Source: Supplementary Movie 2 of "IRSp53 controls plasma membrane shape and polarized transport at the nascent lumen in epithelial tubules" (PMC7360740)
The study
The authors ask what IRSp53, a protein that binds curved plasma membrane and actin regulators, does when epithelial cells build a hollow, polarised structure. They use cultured kidney (MDCK) and intestinal (Caco-2) cells, zebrafish and mice. Single MDCK cells placed on Matrigel divide and grow into cysts, hollow balls of cells around a central lumen.

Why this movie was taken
It is part of the description of IRSp53 in living cells at the earliest stages of cyst formation. MDCK cells expressing GFP-IRSp53 were seeded as single cells on Matrigel; no other treatment is stated. Left panel: bright field. Right panel: GFP-IRSp53 (green), showing where the tagged protein is. Spinning disk confocal imaging began 6 h after seeding, one image every 5 min for 15 h. The file has 81 frames, so it may cover only part of that period; no clock is printed. Any white circles were added by the authors to mark structures of interest. Scale bar 10 µm.

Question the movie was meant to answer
Where is GFP-IRSp53 in the cell, and does its distribution change over time in early cyst formation?

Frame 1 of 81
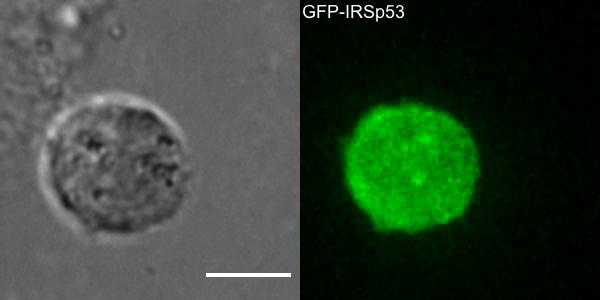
A single MDCK cell, about 6 h after being seeded on Matrigel, is at the starting point of cyst formation: it has no neighbour to share a junction with, and so no place yet to build a lumen. Normally such a cell divides, and the two daughters deliver apical membrane proteins by vesicle traffic to the contact between them, around the midbody, while the Matrigel-facing surface becomes basal. That shared apical patch then opens into the lumen. IRSp53 is a candidate organiser of this step because its I-BAR domain binds curved, phosphoinositide-rich plasma membrane while its SH3 and Cdc42-binding regions recruit actin regulators. The movie asks where the tagged protein sits before, during and after the cell acquires an axis.

Here the cell is rounded, roughly 16 µm across, with granular cytoplasm and no furrow or cell–cell boundary. GFP-IRSp53 fills most of the cell body, with slightly stronger patches along parts of the edge and a few small interior puncta that could be vesicles or protein clusters. No one side dominates, so IRSp53 shows no clear polarity yet. The cell is probably in interphase and still poorly spread, though roundness alone cannot exclude approaching mitosis, and no nuclear outline is distinct.

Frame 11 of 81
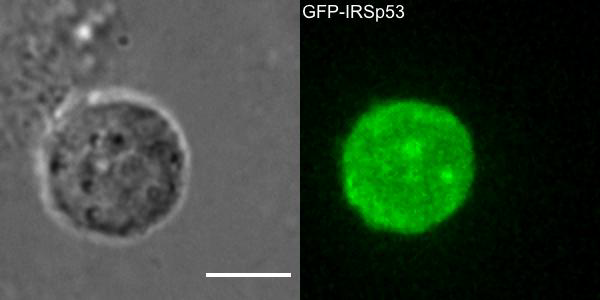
The cell is still single and unpolarised about 50 minutes on, but some of its IRSp53 is now gathered in discrete puncta, and one appears to travel inward from the cortex. The authors circle it in four successive images, on the edge facing the granular material. Over those 15 minutes it goes from about 1.3 to 3.9 µm below the surface and brightens, then no longer stands out 5 minutes later. IRSp53 is probably riding on a vesicle or membrane tubule, as in endocytosis. The net speed, near 0.2 µm per minute, is far slower than a continuous motor run, so the carrier would have to pause or be held by cortical actin. With 5 minutes between images, separate clusters forming in turn are also possible, and GFP alone cannot show that a membrane is present.

A second punctum, on the opposite side, sits about 2.5 to 3 µm deep and persists, and another brightens near the centre. Most of the protein remains diffuse, with patchy enrichment at the edge that recurs on one flank, but no stable pole. The cell briefly widens and changes outline, then rounds up again without a furrow, so this does not look like division.

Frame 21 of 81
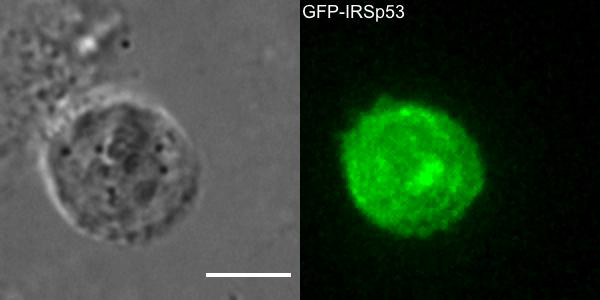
The cell is concentrating IRSp53 in one interior site while still single and without a furrow. The flank punctum carries on inward, from about 3 to almost 6 µm below the surface in the first 15 minutes, and then holds that depth. The central punctum brightens briefly and fades, so by about 25 minutes the flank-derived one alone stands out. It then grows from about 2 µm to an irregular, elongated patch roughly 4.5 µm long. Inward transport of an IRSp53-bearing membrane from the periphery, followed by fusion or clustering at a recycling-endosome-like compartment, would explain this. In other work, podocalyxin and Crumbs3 are taken from the matrix-facing membrane and carried to the first cell–cell contact (PMC4822036); IRSp53 could be following a similar route before a contact exists. Without an apical or endosomal marker, however, this could equally be a protein aggregate, and the missing punctum may have left the focal plane.

IRSp53 also marks small, changing protrusions on one side of the cell, consistent with its known role in filopodia, although blebs are possible. Edge enrichment still shifts between flanks, so the cortex has no stable pole. The persistence of the interior patch makes random flicker unlikely, but does not yet establish an apical axis.

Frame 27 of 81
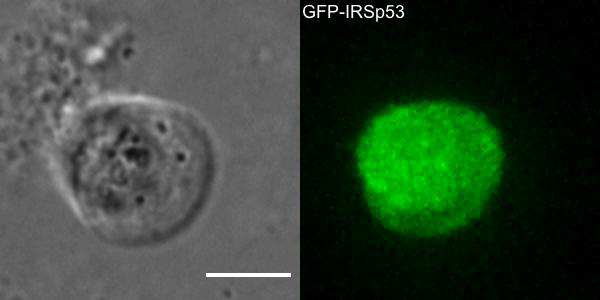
The cell is reducing its interior IRSp53 patch, still as a single cell with no furrow. The patch stays about 4.5 µm long for 5 minutes, bends into a crescent, then shrinks within another 5 minutes to a body a little over 2 µm across. That smaller body holds for about 15 minutes and disappears only in the last 5. Such reshaping favours a dynamic membrane compartment over a rigid aggregate. IRSp53 may be leaving as vesicles or dissolving into the cytosol, but the final loss coincides with a general softening of fine detail in the cell, so the patch may simply have gone out of focus. Whether the store has ended cannot be decided here.

Small IRSp53-positive patches recur near one flank for the last 15 to 20 minutes, but this is too weak to call a pole. In the last 5 minutes the opposite margin becomes smooth and granule-free, and the small protrusions disappear. Actin-driven spreading, a broad bleb, or a different level of the cell coming into focus could do this; IRSp53 is not enriched at that margin.

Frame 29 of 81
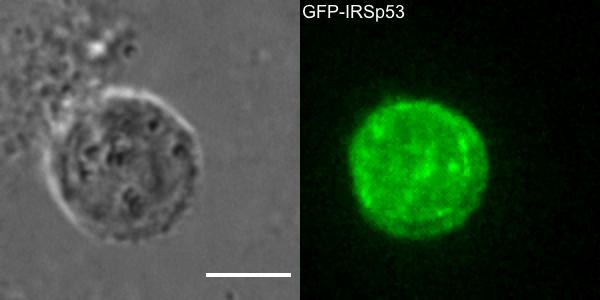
The cell shows a changed margin, and IRSp53 goes from mostly diffuse to sharply patterned, with no furrow. The granule-free rim narrows over the first 5 minutes; in the next 5 the edge turns finely scalloped and granules lie closer to it. Actomyosin wrinkling of a broad bleb or lamella could do this, but the cell's outline does not shrink, and the sharpening affects edge and interior together. A shift in focal level is therefore at least as likely, and contraction is only a guess.

In that second step, IRSp53 lines up in broken arcs about 2.5 µm inside the edge on the formerly smooth side, with a dimmer zone beyond. IRSp53 may be binding folded membrane there, or an actin-rich cortex; a row of vesicles is also possible without a membrane or actin marker. An interior patch about 3 µm long is visible again near the place where one was last seen, which suggests the store was hidden rather than lost. A new patch beside the edge facing the granular material deepens from about 1 to 2 µm below the surface, the same side as the circled punctum earlier. With enrichment on several sides, the cell still lacks a single IRSp53 pole.

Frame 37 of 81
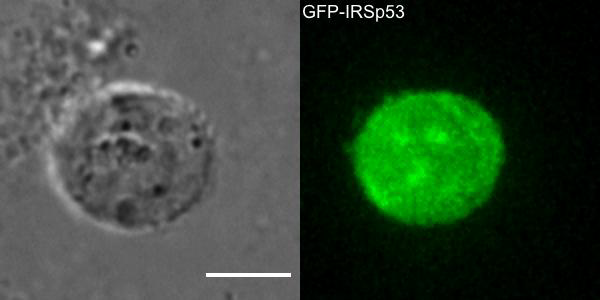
The cell is gathering IRSp53 inside in several separate sites, at least one of which appears to come from the cortex, while it stays single and without a furrow. The patch first seen beside the edge facing the granular material moves from about 2 to 5 µm below the surface over these 40 minutes, in small steps, as an inward-moving membrane carrier or cluster would. It is the third IRSp53 structure to go inward in this cell, which makes traffic from plasma membrane to interior the likeliest common cause.

Meanwhile the arcs near the margin lose their continuity within 5 minutes. A central patch about 5 µm long forms and then splits and shortens, and small puncta beside it appear to gather into another cluster over about 20 minutes. Three dimmer patches remain, one of them the edge-derived one. Clustering and splitting of endosome-like membranes would explain this, but lineage between the central pieces is uncertain.

IRSp53 also recurs along another flank through most of these 40 minutes, its steadiest edge enrichment so far. It weakens near the end, so this is a bias, not an established pole. The cell becomes slightly oval without dividing.

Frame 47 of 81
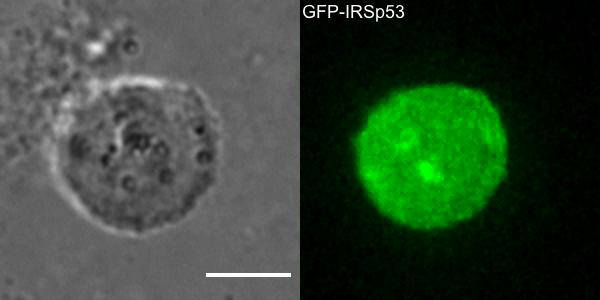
The cell is shifting its interior IRSp53 toward one dominant site with a weaker second one, while staying single, rounded and without a furrow. All three patches brighten over the first 15 minutes. In the next 10 minutes the largest shrinks to a punctum close to the patch that had come in from the edge, then fades, leaving one irregular, weaker patch at the edge-derived site. The third persists throughout, changing from an elongated streak into a compact body about 2.5 to 3 µm across. The edge-derived patch stays 5 to 6 µm below the surface, so its inward movement has ended.

Fusion or clustering of endosome-like membranes could produce this, though IRSp53 may also have been released or moved out of focus. By the end the weaker patch looks like a ring about 2 µm wide with a dim centre. IRSp53 may coat a vacuole there, but a circle of small vesicles would look similar.

Edge enrichment comes and goes on the same flank as before and also appears opposite. The cortex therefore still has no pole, and interior consolidation does not by itself establish an apical axis.

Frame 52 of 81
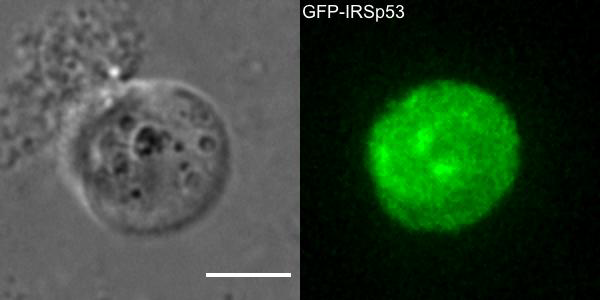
The cell is rebuilding its second interior IRSp53 site, so that two strong sites lie a few micrometres apart. The possible ring gives way within 5 minutes to a couple of small spots, then to a brighter streak about 4 to 4.5 µm long that lasts roughly 10 minutes, bends into a hook and shortens. The compact body persists beside it, dimming only at the end. The hook's hollow side seems to face the central cluster of dark, vacuole-like bodies in bright field, so IRSp53 may lie on or beside their membranes, though the two panels may not align exactly.

At the cortex, IRSp53 stays stronger along the flank nearer the streak, first as a punctum, then a longer band, finally a patch about 2 µm inside the edge. This is a growing bias, not a fixed pole. A brief small protrusion appears nearby. In the last 5 minutes the outline becomes smooth and the far side of the cell dims. The granular material outside the cell changes its appearance in the same step, so a shift in focal level explains at least part of this. The cell remains single and unfurrowed.

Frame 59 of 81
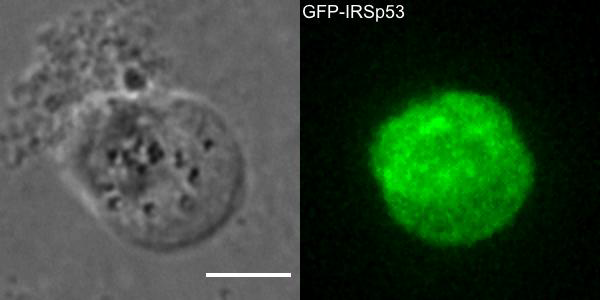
The cell is losing its two-site interior store and showing IRSp53 in several scattered sites, still single and unfurrowed. Both interior patches weaken within about 10 minutes, while IRSp53 forms a brief streak along the edge facing the neighbouring granular material and, on the favoured flank, puncta that join into a band 6 to 7 µm long. Over the following 10 minutes, five or more interior patches stand out around a dimmer region, beside the flank band. Two elongated patches then dominate opposite the smooth margin, and they soften by the end. Endosome-like membranes may be splitting and regrouping, but continuity between patches is unclear.

The sharp pattern coincides with a scalloped edge and granules near the margin, as it did earlier; smooth, granule-free cytoplasm then returns there as the cell widens slightly. The granular material outside the cell alternates in appearance at nearly the same times, so a change in focal level explains part of this cycle. Cortical contraction that folds the membrane remains possible but is not shown. The flank band is the longest cortical enrichment so far, yet it fades too, so the growing bias has not become a pole.

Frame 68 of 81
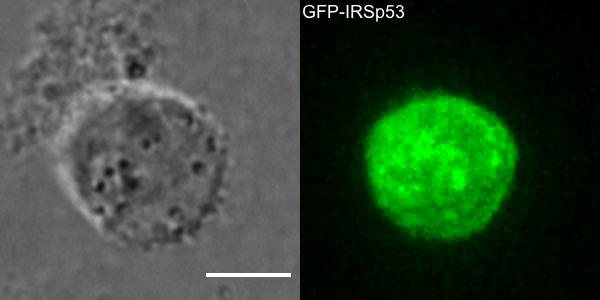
The cell is alternating between a smooth, granule-free margin and a scalloped one, while IRSp53 keeps regrouping inside it. The margin roughens by about 15 to 20 minutes, smooths again, then scallops at the end as granules reach the edge. At the first scalloping, IRSp53 forms a thin arc just inside one side, beyond a dim gap, and a small bleb or protrusion appears on another. At the second, IRSp53 puncta appear near the edge and spread into the formerly dim zone. Repeated actomyosin contraction could explain this, but the cell's outline does not become smaller when its margin scallops, so imaging a slightly different level of the cell each time is at least as good an explanation.

The interior sites behave differently: two elongated patches flank a dim region about 4 µm wide even while the margin is smooth, then several brighter patches form, one about 2 µm long. The interior store is therefore not tied to the state of the margin, whereas the cortical clusters are seen only with the scalloped one. The dim region may be a vacuole or part of the nucleus. The cell remains single and unfurrowed, with no stable IRSp53 pole.

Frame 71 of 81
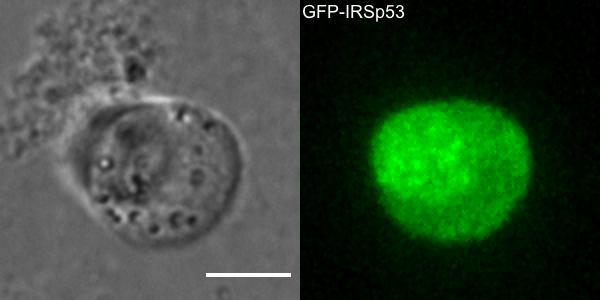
The cell returns to a smooth margin, and IRSp53 loses its sharp pattern again. Within 5 minutes the cortical puncta on the scalloped side are mostly gone. Over the next 10 the margin becomes smooth, a narrow granule-free rim returns, and the cell widens by about 1 µm along its long axis. Lower cortical tension followed by spreading or broad blebbing could explain this, but a focus shift would soften the puncta in the same way, and nothing here reports tension.

The interior store fades more slowly. The brightest patch, about 2 µm across, briefly joins a branching streak, then weakens over 10 minutes into mottled signal. IRSp53 now stays higher across the half of the cell facing the granular material, and lower in a broad crescent opposite. That half also holds most of the vacuole-like bodies and a rounded outline, possibly the nucleus, so the asymmetry may reflect organelle-rich or thicker cytoplasm rather than a cortical pole. There is still no furrow.

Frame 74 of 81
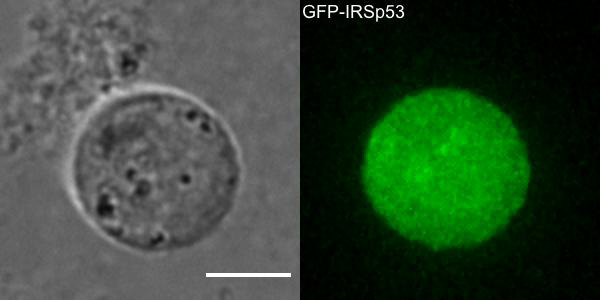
The cell is probably entering mitosis. Between 5 and 10 minutes into this interval it abruptly becomes almost circular, with a smooth, bright-edged outline, then widens slightly to about 19 to 20 µm. The granule-free rim and the flattened side facing the granular material disappear, and the rounded outline that may have been the nucleus is no longer visible. Mitotic rounding, which in other cells is driven by cortical actomyosin and osmotic swelling (PMC7423972), with nuclear envelope breakdown, would explain all of this. Detachment or a focus shift could mimic part of it, and no chromosomes or furrow are visible to confirm it.

IRSp53 changes in the same step: the bright half and dim crescent even out into nearly uniform signal, leaving three or four small interior spots that weaken further 5 minutes later. The cell's summed signal changes by no more than about 10%, so the protein is redistributed rather than lost, probably released into mixed cytoplasm as endosome-like membranes disperse. Loss of the asymmetry supports organelle layout or cell thickness, not a cortical pole, and the round cortex lacks the IRSp53 clusters seen earlier at the scalloped margin.

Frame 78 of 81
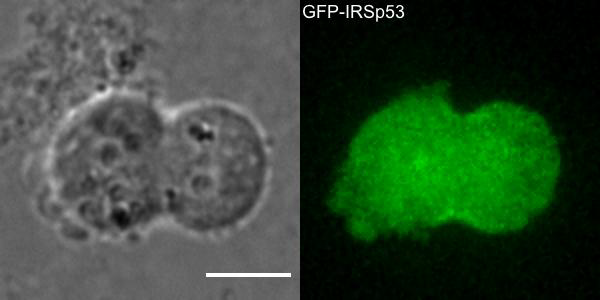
The cell has begun cytokinesis, confirming that the rounding was mitotic. It holds its circular shape for about 15 minutes, then within one 5-minute step elongates to roughly 27 µm and a furrow narrows its middle to about 11 to 12 µm. A contracting actomyosin ring would drive this. Blebs cover the outer end of one daughter while the other stays smooth, probably because polar cortex is weaker or under uneven pressure.

During rounding, IRSp53 stays nearly uniform apart from two small interior spots, one compact and one fading into a hazy patch. They appear to move apart, so they could be endosomes gathered near spindle poles, but nothing marks the poles here. As the furrow forms, IRSp53 lines one side of it in a thin band, with only faint signal opposite. It may be binding curved, phosphoinositide-rich membrane or ring-associated actin, although membrane folding could brighten the edge. Most protein remains diffuse, but this is the first enrichment at the future daughter–daughter contact, where a lumen could later start.

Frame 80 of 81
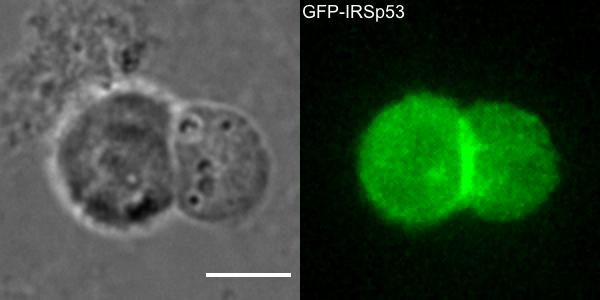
The two daughters have separated along a shared contact, and IRSp53 now has its first strong, single site of enrichment at the cell surface. Within 5 minutes the furrow closes into a continuous boundary and the blebs largely retract as polar cortex regains stability. IRSp53 already lines about 8 µm of that boundary as a thin band near 1.1 µm wide. Over the next 5 minutes the band thickens to roughly 1.8 µm, lengthens to 9 to 10 µm, and its total signal above the cytoplasm rises by about half. By then it holds about three times as much excess signal as the largest interior patch seen earlier. The outer edges stay only weakly enriched.

Two apposed membranes, or a tilted contact, would add some brightness and width, but continued gain after closure suggests active recruitment, probably by phosphoinositide-rich membrane and new junctional actin. One daughter keeps a small interior spot about 4 µm from the contact, which could be endosomes supplying it, though no delivery is seen. A dimmer round area there may be the re-forming nucleus. IRSp53 thus marks the presumptive lumen site immediately after division, but no lumen is open, and whether abscission is complete cannot be judged.

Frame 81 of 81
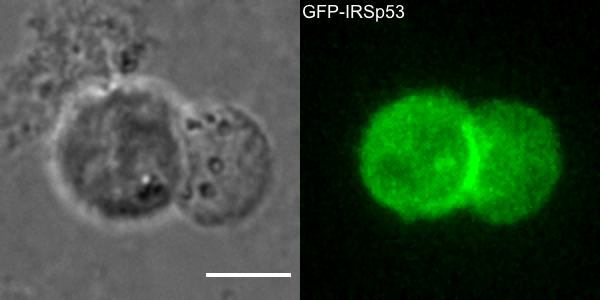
The daughters keep IRSp53 concentrated at their shared contact while that contact changes shape. Within 5 minutes the nearly straight band bows by roughly 1 µm into the smaller daughter, following the larger daughter's rounded outline. Higher cortical tension or pressure in the larger cell could push it outward, though a shift in how the cells overlap is also possible. The band stays about 9 µm long but is slightly narrower, and its total signal is about a tenth lower, so some of its earlier thickening may have come from a tilted contact rather than added protein.

The larger daughter's interior IRSp53 spot becomes more distinct, about 2 µm across and still about 4 µm from the contact. It is probably a regrouping endosome-like store, but no delivery is seen.

Across the movie, IRSp53 goes from shifting interior and cortical clusters, some moving inward from the cortex, to one daughter–daughter site that lasts from furrow closure to the end, about 10 minutes. This precedes any visible lumen, and without an apical marker the site could still be a general cell–cell junction.

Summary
To form a cyst, a single MDCK cell must divide and place apical membrane at the new contact between its daughters. IRSp53 could help there by linking curved, phosphoinositide-rich membrane to actin regulators. Times assume 5 minutes per frame from 6 h after seeding. For about 6 h the cell stayed single. Most GFP-IRSp53 was diffuse, but discrete structures moved inward from the cortex. One, circled by the authors, went from 1.3 to 3.9 µm below the surface between 20 and 35 min. A flank punctum then moved from 2.5 to 6 µm deep by 1 h 05 min and grew into the main interior patch, and an edge patch moved from 2 to 5 µm deep between 2 h 20 min and 3 h. Interior patches formed, faded and regrouped, probably on endosome-like membranes. Cortical enrichment was transient, as arcs at 2 h 20 min and a band on one flank around 4 h 30 min. By 6 h 05 min the cell had rounded for mitosis and IRSp53 was nearly uniform. At 6 h 25 min a furrow formed with IRSp53 along its edge. By 6 h 30 min a thin band lined the daughter–daughter contact; it thickened by 6 h 35 min and remained at 6 h 40 min, when the contact bowed toward the smaller daughter. No lumen opened.

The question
The movie answers the question partly. It clearly shows that the distribution changes. GFP-IRSp53 is mainly diffuse with patchy edge signal in frame 1, and the circled structure goes from edge to interior in frames 5 to 8. The protein occupies cortical arcs and interior clusters in frame 29 and interior and flank sites in frame 52, and is almost uniform in frame 74. It first enriches at the furrow in frame 78, then along the contact from frame 79. The contact is its strongest single site, with about three times the excess signal of the largest earlier interior patch, and it forms within 5 to 10 minutes of furrowing. The 5-minute interval leaves the identity of each moving structure inferred. The recording ends before a lumen, shows one cell, and has no apical, junctional or membrane marker. It cannot separate an early apical site from general cell–cell contact, or show whether interior clusters supply it. In the study's two-colour movie of another cell, IRSp53 lines the new contact while podocalyxin is still in puncta inside the cell, so the order IRSp53 first fits both.

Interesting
1. Three IRSp53 structures moved inward by about 2.5 to 3.5 µm before any cell–cell contact existed, at only about 0.1 to 0.2 µm per minute. Apical proteins are known to be carried from the matrix-facing membrane to the first contact (PMC4822036), and IRSp53 may travel on such carriers or stay on slowly moving cortical invaginations. I am fairly sure of the inward shift of the two later structures, and less of a membrane carrier. Imaging every few seconds with podocalyxin, Rab11 and a surface-labelled membrane dye would test this.

2. IRSp53 appears at the furrow before the contact closes, so it may respond to ring actin or phosphoinositides rather than to adhesion. I am moderately sure of the early enrichment. It looks stronger on one edge, but the difference is small and tilt could create it. Fast 3D imaging with membrane and myosin markers, plus I-BAR mutants, would help.

3. Cortical IRSp53 clusters are seen with a scalloped margin and vanish with a smooth one. Membrane folding might recruit the protein, but the outline does not shrink when it scallops, and material outside the cell sometimes changes appearance at the same time. A shift in focal level may explain much of this; confidence in a biological link is low. Z-stacks with a membrane marker, with and without blebbistatin, would separate these.

4. The daughters look unequal: about 15 and 13 µm across, with cytoplasmic IRSp53 roughly 20% brighter in the larger one, which also holds the distinct interior spot. Confidence is low, since one optical plane may cut them differently. Interior patches need not disperse at mitosis either: in the study's companion movie of another cell, one large patch persists through rounding. Measuring volumes and GFP against a cytosolic marker over many divisions would tell.

